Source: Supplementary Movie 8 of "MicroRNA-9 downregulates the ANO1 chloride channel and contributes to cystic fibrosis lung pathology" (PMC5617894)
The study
The authors work on ANO1, a calcium-activated chloride channel of airway epithelium, and on the microRNA miR-9. They test an oligonucleotide, the ANO1 target site blocker (TSB), designed to cover the miR-9 site in the ANO1 3'UTR, in cultured cells and in CF mice.

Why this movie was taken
It is the control recording for an in situ mucus transport assay. The animal is a male CF mouse homozygous for the F508del CFTR mutation, given control TSB by intranasal instillation (10 mg/kg, once a week for two weeks) and killed seven days after the last dose. The trachea is exposed and left in the body. A small bolus of phenol red dye is placed at one end and its transport is observed. The movie legend says the caudal end; the methods mention the laryngeal opening. Single colour view, 640 by 480 pixels, no labels, clock or scale bar; frame interval not stated, and many frames are repeats.

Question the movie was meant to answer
Does the dye move along the trachea of a control-treated CF mouse, and if so in which direction and how fast?

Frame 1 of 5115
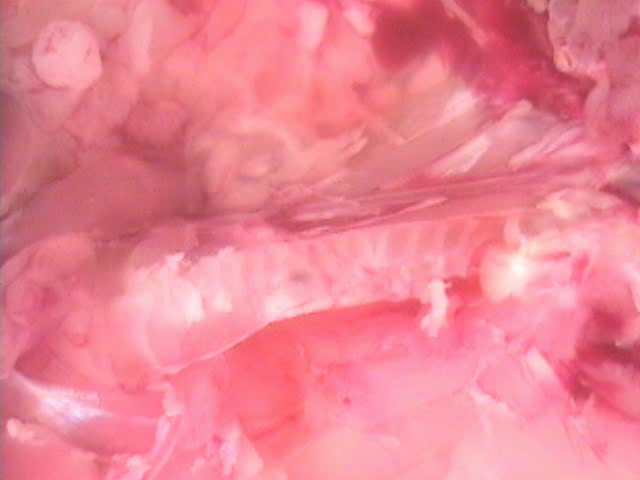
The trachea of this CF mouse lies exposed but still in the body, its cartilage rings showing as pale cross-bands through a thin, translucent wall, with strips of what is probably neck muscle alongside. The rings hold the airway open. Inside, and too small to resolve here, ciliated cells normally beat in coordinated waves through a thin watery layer and sweep the overlying mucus toward the larynx, while secretory cells supply mucus components. Chloride secretion, with water following, helps keep that layer deep and the mucus loose. In this animal F508del disables most CFTR. Mouse tracheal cells have only small CFTR currents beside large calcium-activated ones that depend on ANO1 (PMC5622110), so the mutation may cost this airway less than a human one, and ANO1 probably matters more. miR-9 represses ANO1, and the control oligonucleotide should leave that brake in place.

The dye tests the combined result of ciliary beating, hydration and mucus properties; it does not measure ANO1 directly. For now, the system is at its starting point. A more saturated red patch borders the tracheal wall at the narrower end, beside a pale rounded mass; it could be dye inside the lumen, but blood or vascular tissue would look similar. The broader end is possibly the larynx, though I cannot confirm it. A single frame cannot show transport, so later displacement of red along the rings will be the evidence.

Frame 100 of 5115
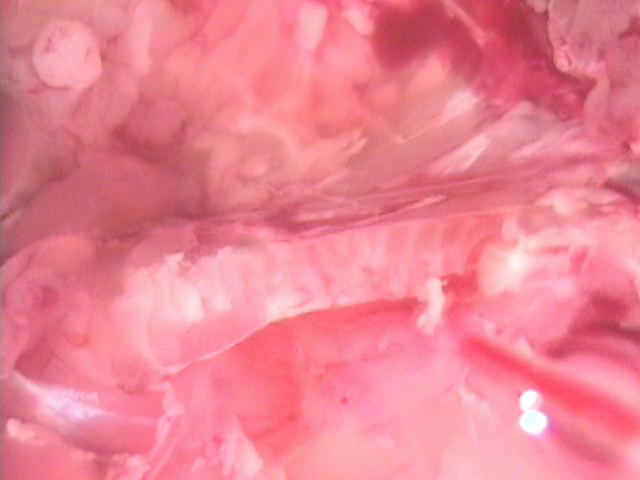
The airway has not yet been challenged. A fine tube of red liquid, probably the phenol red bolus, approaches the narrower end from outside the trachea, but no red has spread along the rings. The red patch beside the pale mass was there before the tube arrived and has not moved, so it is more likely blood or vascular tissue than dye in the lumen.

Loading here would make the narrower end the starting point. If the legend's caudal loading is right, the broader end is the larynx, the direction cilia normally sweep; the methods' wording leaves this open.

The trachea shows no breathing movement, as expected after death. In other preparations, cilia keep beating for a while on remaining ATP, without blood flow or nerve input, so the epithelium could still move mucus. Whether it does in this CF airway, where liquid secretion is probably limited, is untested so far.

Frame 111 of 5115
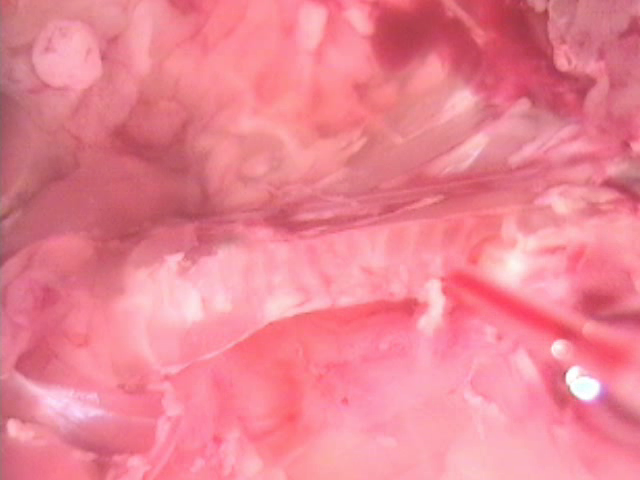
The airway epithelium is about to receive its load, but the trachea has not responded yet: the dye-filled tip has reached the tracheal edge at the narrower end, and the rings beyond it are no redder than before. The tip meets the wall at the red patch beside the pale mass, so that patch may be the blood-stained margin of an opening cut into the trachea, which would fit my earlier reading of blood rather than luminal dye. The tip now hides part of it, so I cannot tell whether it has entered the lumen.

This matters for what follows. A bolus would wet the surface and could briefly add liquid to a layer that is probably poorly hydrated in this CF airway. Any first rush of dye could come from ejection pressure or capillary spreading; only continued movement after the tip withdraws would point to cilia carrying it.

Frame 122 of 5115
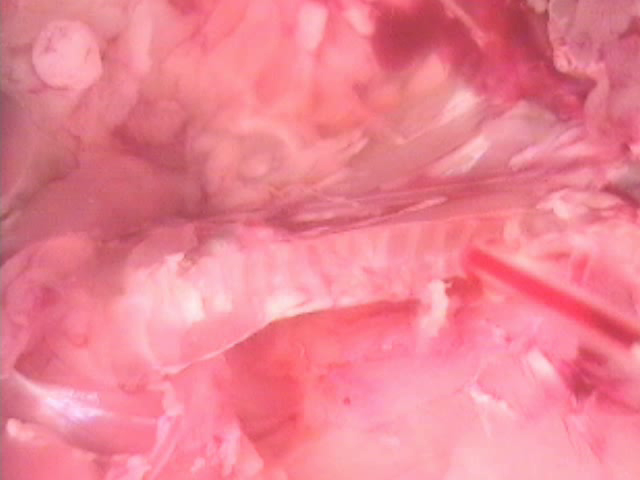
The airway epithelium still has no visible load to move. The tip has shifted along the tracheal edge and now rests against or over the last visible rings at the narrower end, but the dye column still fills it to the end, and the rings ahead are no redder than before. The repositioning happened early in this interval, after which tube and trachea stayed still, so nothing here can be credited to cilia.

Where the tip lay before, a dark red gap now shows beside a pale tissue strip. It could be a shadowed opening, pooled blood or a little leaked dye; its dull tone favours blood or shadow. The red patch and pale mass that I linked to a cut margin are now largely obscured or displaced, so the position of any opening is less certain than I suggested.

Dye held in the tube cannot report mucus clearance, so this CF airway's transport remains untested.

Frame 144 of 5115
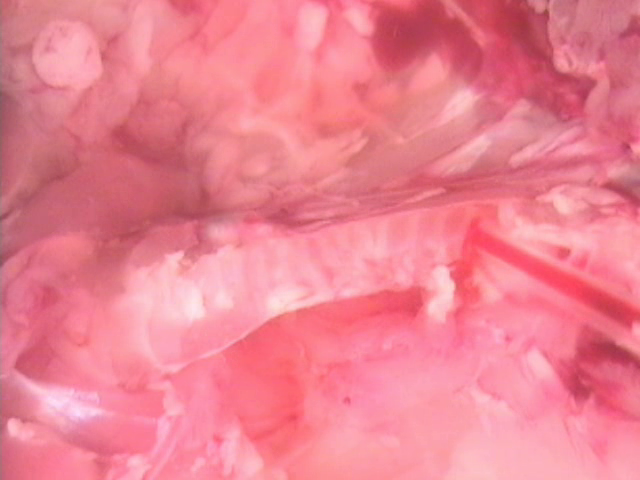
The airway margin now seems to be receiving dye, but the epithelium is not visibly carrying it along the trachea. As the tip shifts at the narrower end and lifts the trachea slightly, a red streak appears beside it, then lengthens crosswise along the edge of the last rings until it meets the gap by the pale tissue strip, which turns from dull to brighter red. The rings toward the broader end gain no colour.

Cilia would be expected to move a load along the airway axis, so this crosswise path points to dye leaking from the tip along a cut or folded edge, with tip movement and perhaps ejection helping. A pale particle drifts freely over the margin of the broader end while the tissue hardly moves, so the preparation probably lies under a layer of fluid, in which leaked dye could also swirl. Some of the streak could be blood exposed as the tip moved, but its match to the tube's contents favours dye. The streak makes an opening at this margin more likely again, after my doubt in the last note.

Some dye may be leaking outside the wall. Whether any has reached the ciliated surface is unclear, so the lack of spread does not yet show failed clearance.

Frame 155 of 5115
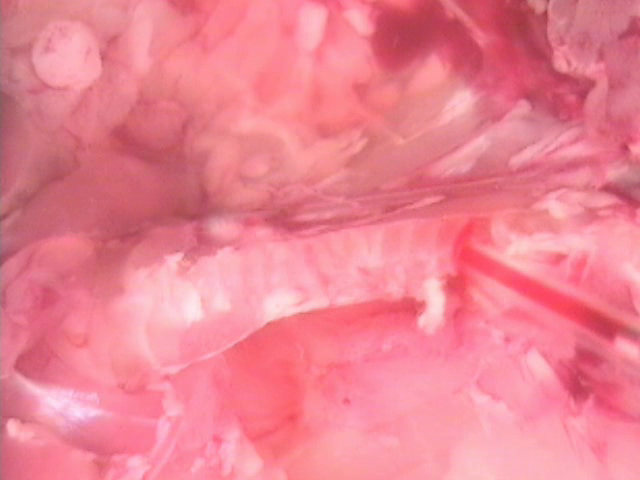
The airway now holds a clearer film of dye at its margin, but the epithelium shows no sign of carrying it. As the tip slides across the narrower end, the lifted trachea and its pale tissue strip settle back, and a thicker red band shows on the tip's far side, bowed across the trachea roughly parallel to the last rings. That curve matches the rim of an open tube, which makes loading at the opening more likely than the outside leak I raised earlier. Meanwhile the gap by the pale strip becomes duller, perhaps because dye shifted toward the band or because the tissue now hides it.

The rings toward the broader end gain no clear colour. The band appears with the movement of tip and tissue and runs across the airway, so handling explains it better than ciliary beating. With the tip still in contact, limited spread says little about CF mucus. The band's edge facing the broader end is now a useful starting line for later transport.

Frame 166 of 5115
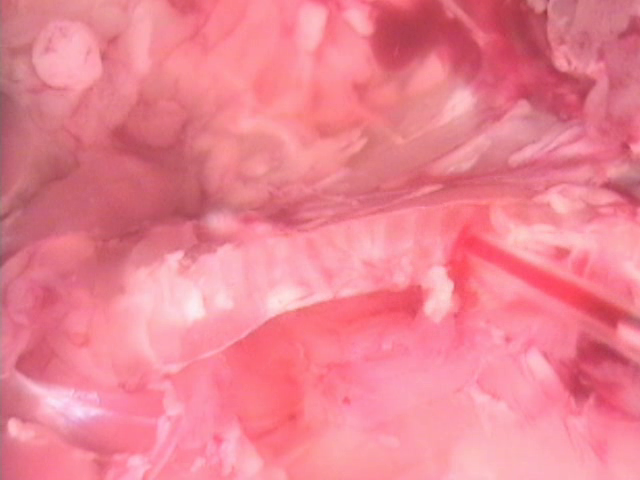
The dye at the airway margin is still moving with the handling rather than being carried by the epithelium. Early in the interval, the red band bowed across the last rings shortens and fades on its far side, while the gap by the pale tissue strip turns bright red again; after that, little changes. The strip and the trachea rise in the same step, back to about where they were before the last interval, so the tip has lifted the opening again.

The red therefore switches place whenever the opening is raised or lowered, as expected if leaked dye is pushed about the rim or if tilting exposes a different part of it. Cilia would be expected to push a load steadily along the airway, not back and forth across it. Some dye may instead have drained into the lumen or outside the wall, but the rings toward the broader end gain no clear colour.

The band is too unstable to serve as the starting line I proposed; that should wait until the tube withdraws. Clearance in this CF airway remains untested.

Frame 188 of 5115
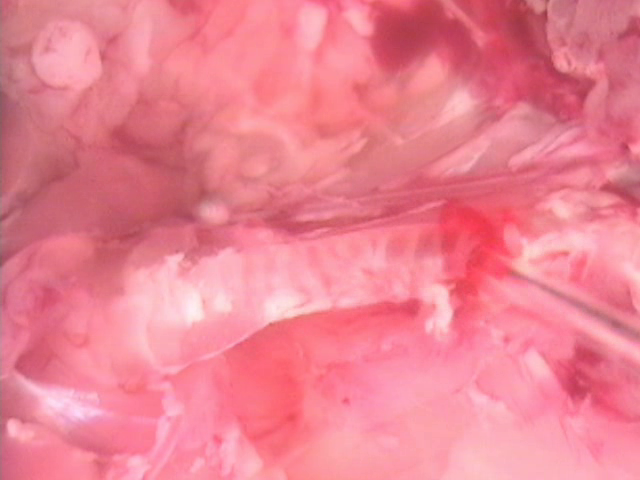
The airway now receives its real load. The plunger advances down the tube and the dye column shortens to a stub at the tip, mostly early in the interval, while a dense red pool grows at the opening. The earlier streaks were therefore only minor leakage before the main delivery.

The tip first pulls the trachea aside, then lets it settle, and by the end the pool reaches under or against the last rings, stopping at a fairly straight edge parallel to them. Beyond that edge, the first two gaps between rings also darken, more weakly, while the rings farther along stay pale. Colour appearing between the cartilages in this way fits dye forced into the lumen and seen through the thinner wall, though liquid on the outer surface could look similar. A separate red spot beyond the pale tissue shows that some dye missed the opening.

The advance comes with the ejection and the settling of the tissue, so pressure is the simplest cause and ciliary transport need not be involved. The epithelium has probably been loaded, and dilute dye already lies ahead of the main pool. Whether this CF airway can carry it farther remains unanswered while the tube stays in contact.

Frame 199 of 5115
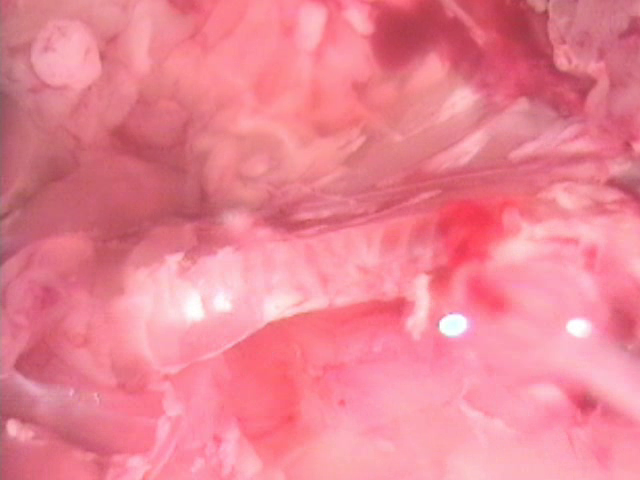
The CF airway now seems to be left with its load: the tube no longer reaches the opening, so ejection pressure should have stopped and the clearance test can begin. The dense dye pool stays at the margin, and the weaker tint in the gaps just ahead of it is still there. The narrow end appears displaced toward the broader end, but the nearby rings, pale tissue tag and pool shift together while the broad part of the trachea stays put, so the epithelium has not carried dye.

A smooth, shiny, rounded surface now blurs the tissue beside the opening, in line with the withdrawing tube. It is probably fluid over the tissue being drawn up by the tube, which would bend the view; that refraction or a last tug could explain the apparent shift. The blurred red patch beneath it may be dye trailing from the tip.

The view is too distorted for a small change in the tint to count, and the interval is too short to say whether clearance is impaired.

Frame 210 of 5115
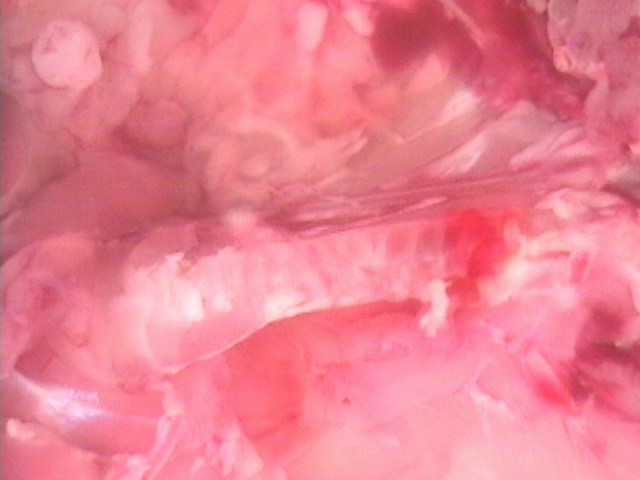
The CF airway is now free of the handling that loaded it, but the epithelium has not visibly carried the dye. The smooth dome beside the opening vanishes early in the interval, exposing sharp, undisturbed tissue, as expected when fluid drawn up by the tube falls back. Where the tube left, a compact spot of dye now lies over tissue well outside the airway, probably the last of the bolus shed from the tip.

As the dome goes, the last rings, the pale tissue tag and the dye pool all return together to their earlier place, through recoil of pulled tissue or the end of a distorted view. The pool's front keeps its place against the rings and stays straight along one of them, which supports dye seen through the wall in the lumen. The first two gaps ahead of it are clearly tinted, to about the same depth as during the ejection, and the third is at most faintly so; farther gaps are pale.

This pattern, a dense front with a dilute zone two gaps ahead, is therefore mostly the work of the ejection and can serve as the starting line. Too little undisturbed time has passed to judge clearance.

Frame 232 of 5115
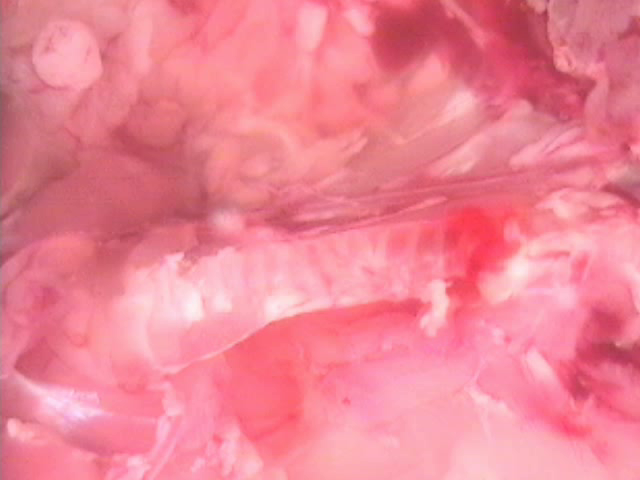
The epithelium is not yet carrying the dye: with the tube gone, the pattern left by the ejection simply holds. The dense pool still ends at the same ring, the first two gaps ahead of it keep the tint they already had, and the third stays at most faintly coloured, while the rings themselves lie still. The dye shows between the cartilages, mainly along the wall beside the muscle strips, as dilute luminal dye would through the thinner wall. A tint that arrives with the pressure and then stops is what passive filling gives, with neither diffusion nor cilia adding to it visibly in this short time.

Dye outside the trachea is clearly moving: the stray spot beyond the pale tissue travels roughly half an airway width, away from the airway, stretching as it goes but staying dense at its leading part. It is probably free dye drifting in fluid over the tissue, perhaps in a current left by the withdrawn tube. No cilia lie there, a reminder that dye movement alone does not prove clearance.

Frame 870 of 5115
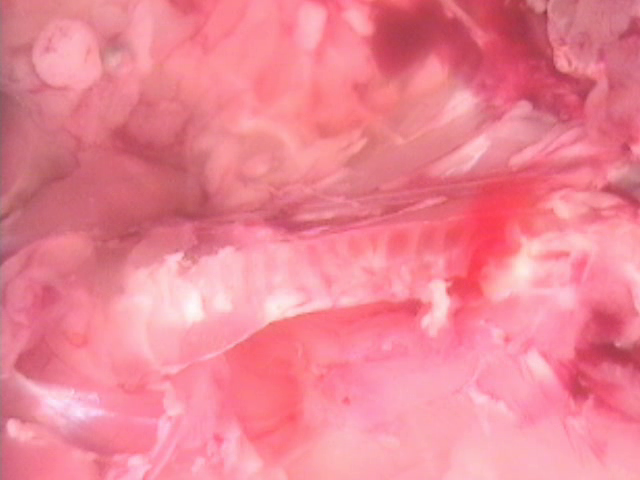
Dilute dye is creeping along the lumen of this CF airway, probably, toward the broader end, while most of the bolus stays near the opening. The tint keeps its place at first, then builds gradually in the third gap ahead of the pool and later, more weakly, in the fourth, with no further handling; the edge of the tint advances rather more than one ring spacing. The rings beyond stay pale and the distant tissue is steady, so this is not a colour shift. Because it starts after the ejection pattern had settled, pressure no longer explains it. Weak ciliary carriage could, but so could diffusion or slow flow of fluid through the opening.

Outside the airway, the stray spot curls into a ring and drifts off, which shows that the tissue lies under fluid. The pool's upper part likewise billows over the adjoining muscle and then thins, so the dense front looks drawn back as part of the bolus is lost by mixing. With fluid free to enter the cut end, the depth of liquid on the epithelium is probably no longer set only by its own secretion. In excised, submerged mouse tracheae, cilia still move particles cranially (PMC2654158), so submersion need not stop them. Without a frame interval, I cannot give the dye's speed.

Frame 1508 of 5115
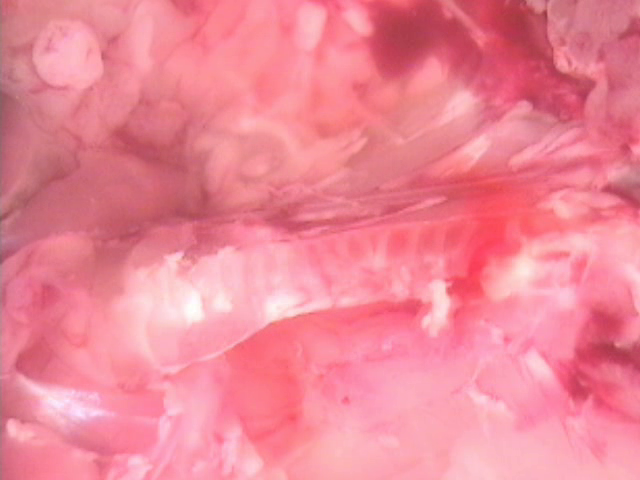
Dye keeps advancing under the rings of this CF airway, slowly and in one direction. The gaps nearest the pool have stopped deepening; it is the third, fourth and fifth gaps ahead of it that redden, and the edge of the tint moves on by about another ring spacing. At the same time colour appears farther across the airway, away from the muscle side, under the middle rings. Tissue beyond the dye becomes slightly paler, so a colour shift cannot explain the gain. The advance is steadier early in the interval and slows toward the end, while the broader end stays pale.

Diffusion from a thinning reservoir would slow like this. Weak ciliary carriage could also move a dilute front along, and would slow as the source ran out, so the profile does not separate them. Effective clearance should also draw dye away from the opening, yet the core of the pool hardly loses strength.

Outside the airway, the dye over the muscle thins late in the interval while a tint grows over the tissue behind the opening, away from the broader end. That is probably loose dye moving and mixing in the overlying fluid, and it drains part of the bolus.

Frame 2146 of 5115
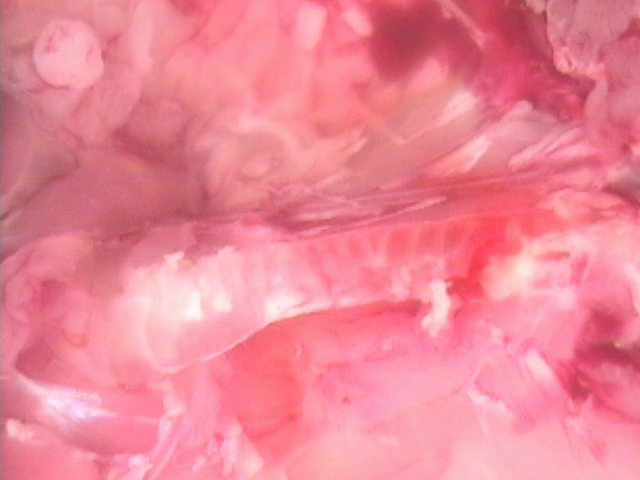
Dye in this CF airway now gains ground more by spreading across the lumen than along it. On the muscle side, the edge of the tint moves only about a third of a ring spacing, far less than before, and the nearer gaps are steady; but under the middle rings colour keeps building on the opposite side of the airway, so the tint there becomes more even from wall to wall. No distinct front runs toward the broader end.

Cilia beating along the axis would not be expected to favour sideways spread, so mixing or diffusion within the lumen is the better guess for this stage, although dye caught in slow mucus could also fill in behind a front that has nearly stopped. The pale reach beyond it is not a limit of visibility, because weaker tints were followed earlier.

Outside the airway, the dye over the muscle fades while that behind the opening stays patchy, as expected of dye diluting in the overlying fluid. The densest dye at the opening holds its strength, so the source is not exhausted; fading outside it should not be counted as clearance. Ciliary activity after death remains unverified.

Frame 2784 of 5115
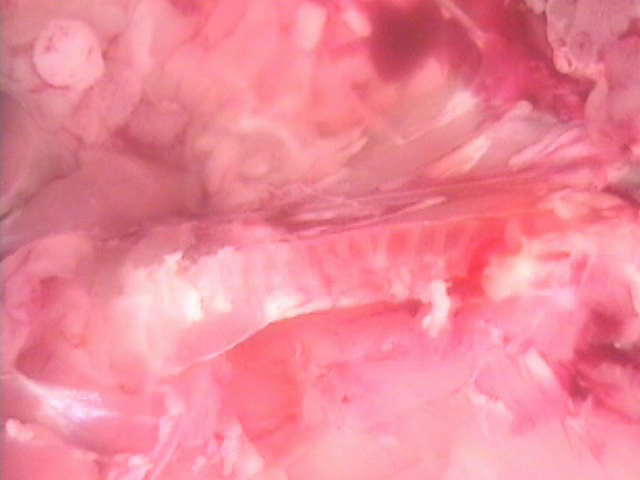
The CF airway no longer visibly carries its load onward: the dye stays densest at the opening, the tint fades out along the middle rings, and the rings toward the broader end remain pale. The edge of the tint moves by only a small fraction of a ring spacing, and the middle gaps hold their colour to within the slow drift in brightness of tissue far from the dye. The sideways filling I described last time has nearly stopped too. The drift in the recording also makes phenol red's hue a poor guide to airway pH.

Outside the airway, the dye over the muscle still fades, to about half its earlier strength, so loss into the overlying fluid continues while the dye under the rings stays put. This contrast suggests that the luminal dye is sheltered from the fluid outside, which supports its being inside the wall.

Working cilia under loose mucus would be expected to keep moving dye even after passive spread runs down, so the stall fits ineffective clearance. It cannot separate sticky mucus from cilia that have stopped after death, or from dye that never properly reached the ciliated surface.

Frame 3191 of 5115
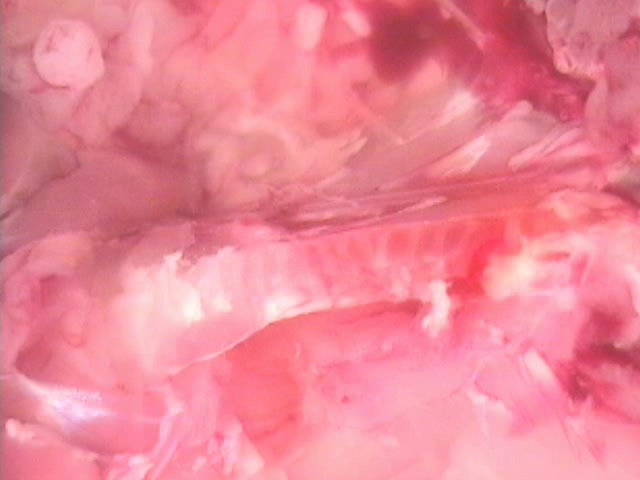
The CF airway shows no visible transport over this interval. Dye remains densest at the opening, the tint still fades along the middle rings, and the rings toward the broader end stay pale. The gaps between the first and middle rings look at most slightly warmer, but tissue well away from the trachea changes hue just as much, so this is no evidence of fresh dye arriving.

The pool and the dye over the muscle are also nearly steady, so passive spreading has probably almost run down, leaving little to mask a slow ciliary drift. The continued plateau makes weak but steady carriage, which I allowed for earlier, less likely: even a small net flow should by now have shifted the edge of the tint or drawn dye away from the opening. Mucus too sticky to move, cilia stopped after death and dye poorly placed in the lumen all remain possible.

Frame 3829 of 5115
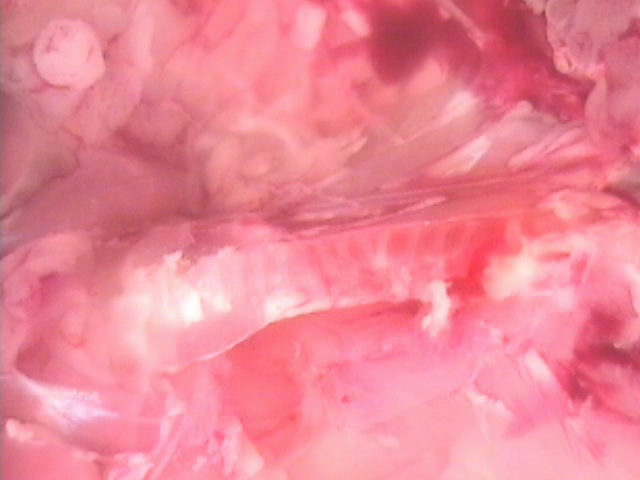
The CF airway again fails to move its load visibly. Dye stays densest at the opening, the tint still fades out along the middle rings, and the rings toward the broader end remain pale. The gaps near the pool look marginally redder, but tissue well away from the trachea shifts in hue by about as much, so I would not count this as new dye arriving.

The pool and the stained muscle are steady too, so dye supply and loss at the opening are probably both close to nil. With no fresh liquid moving and no handling, only active ciliary carriage could be expected to shift the tint's edge, and none shows.

I leaned too hard on elapsed time last note: with many repeated frames and no stated interval, a very slow drift cannot be excluded. The stall still cannot tell sticky, poorly hydrated mucus from cilia stopped after death or poorly placed dye.

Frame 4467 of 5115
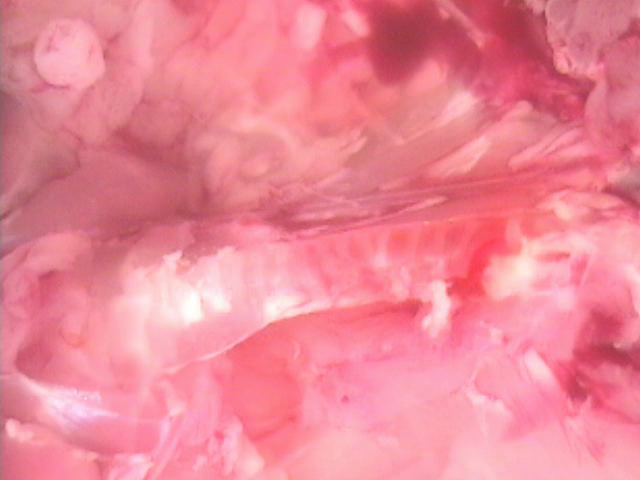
The CF airway still shows no visible carriage of its load. Dye remains densest at the opening, the tint still fades out along the middle rings, and the rings toward the broader end stay pale. The clearest change is outside the lumen: the tint behind the opening weakens while faint colour returns over the muscle beside it, so the leftover loose dye has probably been swept from one place to the other by slow movement of the overlying fluid.

That shift leaves the edge of the luminal tint where it was. The plateau thus persists through another undisturbed stretch, with no late surge along the rings, so nothing suggests that a stuck mucus layer has loosened or that clearance has resumed. Luminal dye that ignores currents outside is again better explained by its being inside the wall.

As a control, this animal gives little visible transport in this late phase, but it cannot by itself tie that to low ANO1 activity. That would need treated animals loaded in the same way, ideally with evidence that cilia are beating in both groups.

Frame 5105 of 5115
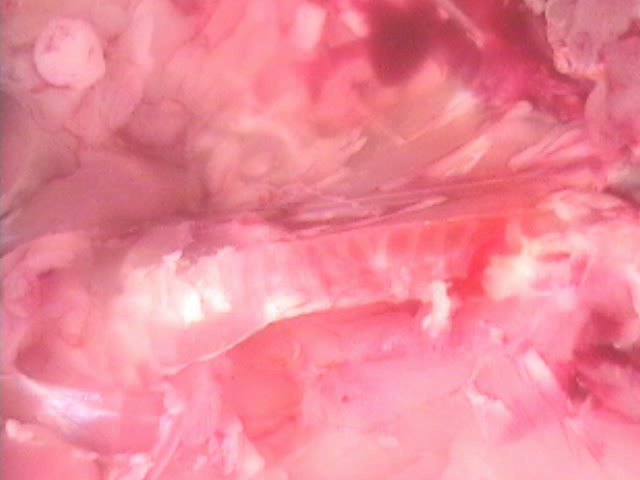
The CF airway ends the recording without visibly carrying its load any further. Dye is still densest at the opening, the tint still fades along the middle rings, and the rings toward the broader end remain pale; the remaining dye outside the lumen is faint and nearly steady.

Across the whole movie, ejection put dilute dye under the first two gaps ahead of the pool. After a pause it crept about three ring spacings, a little more than one airway width, toward the broader end, most of it before about frame 1500, then spread sideways and stalled. The late stillness I described therefore does not cover that slow, one-way advance, to which weak ciliary carriage could have contributed alongside diffusion. Without a scale or frame interval it has no true speed.

The stall is what poor mucus clearance would look like, plausibly from altered CF mucus with CFTR disabled and miR-9 still restraining ANO1. That cause is inferred: neither ciliary beating, hydration nor ANO1 is visible here, fluid covers the preparation, and much dye was lost outside the lumen.

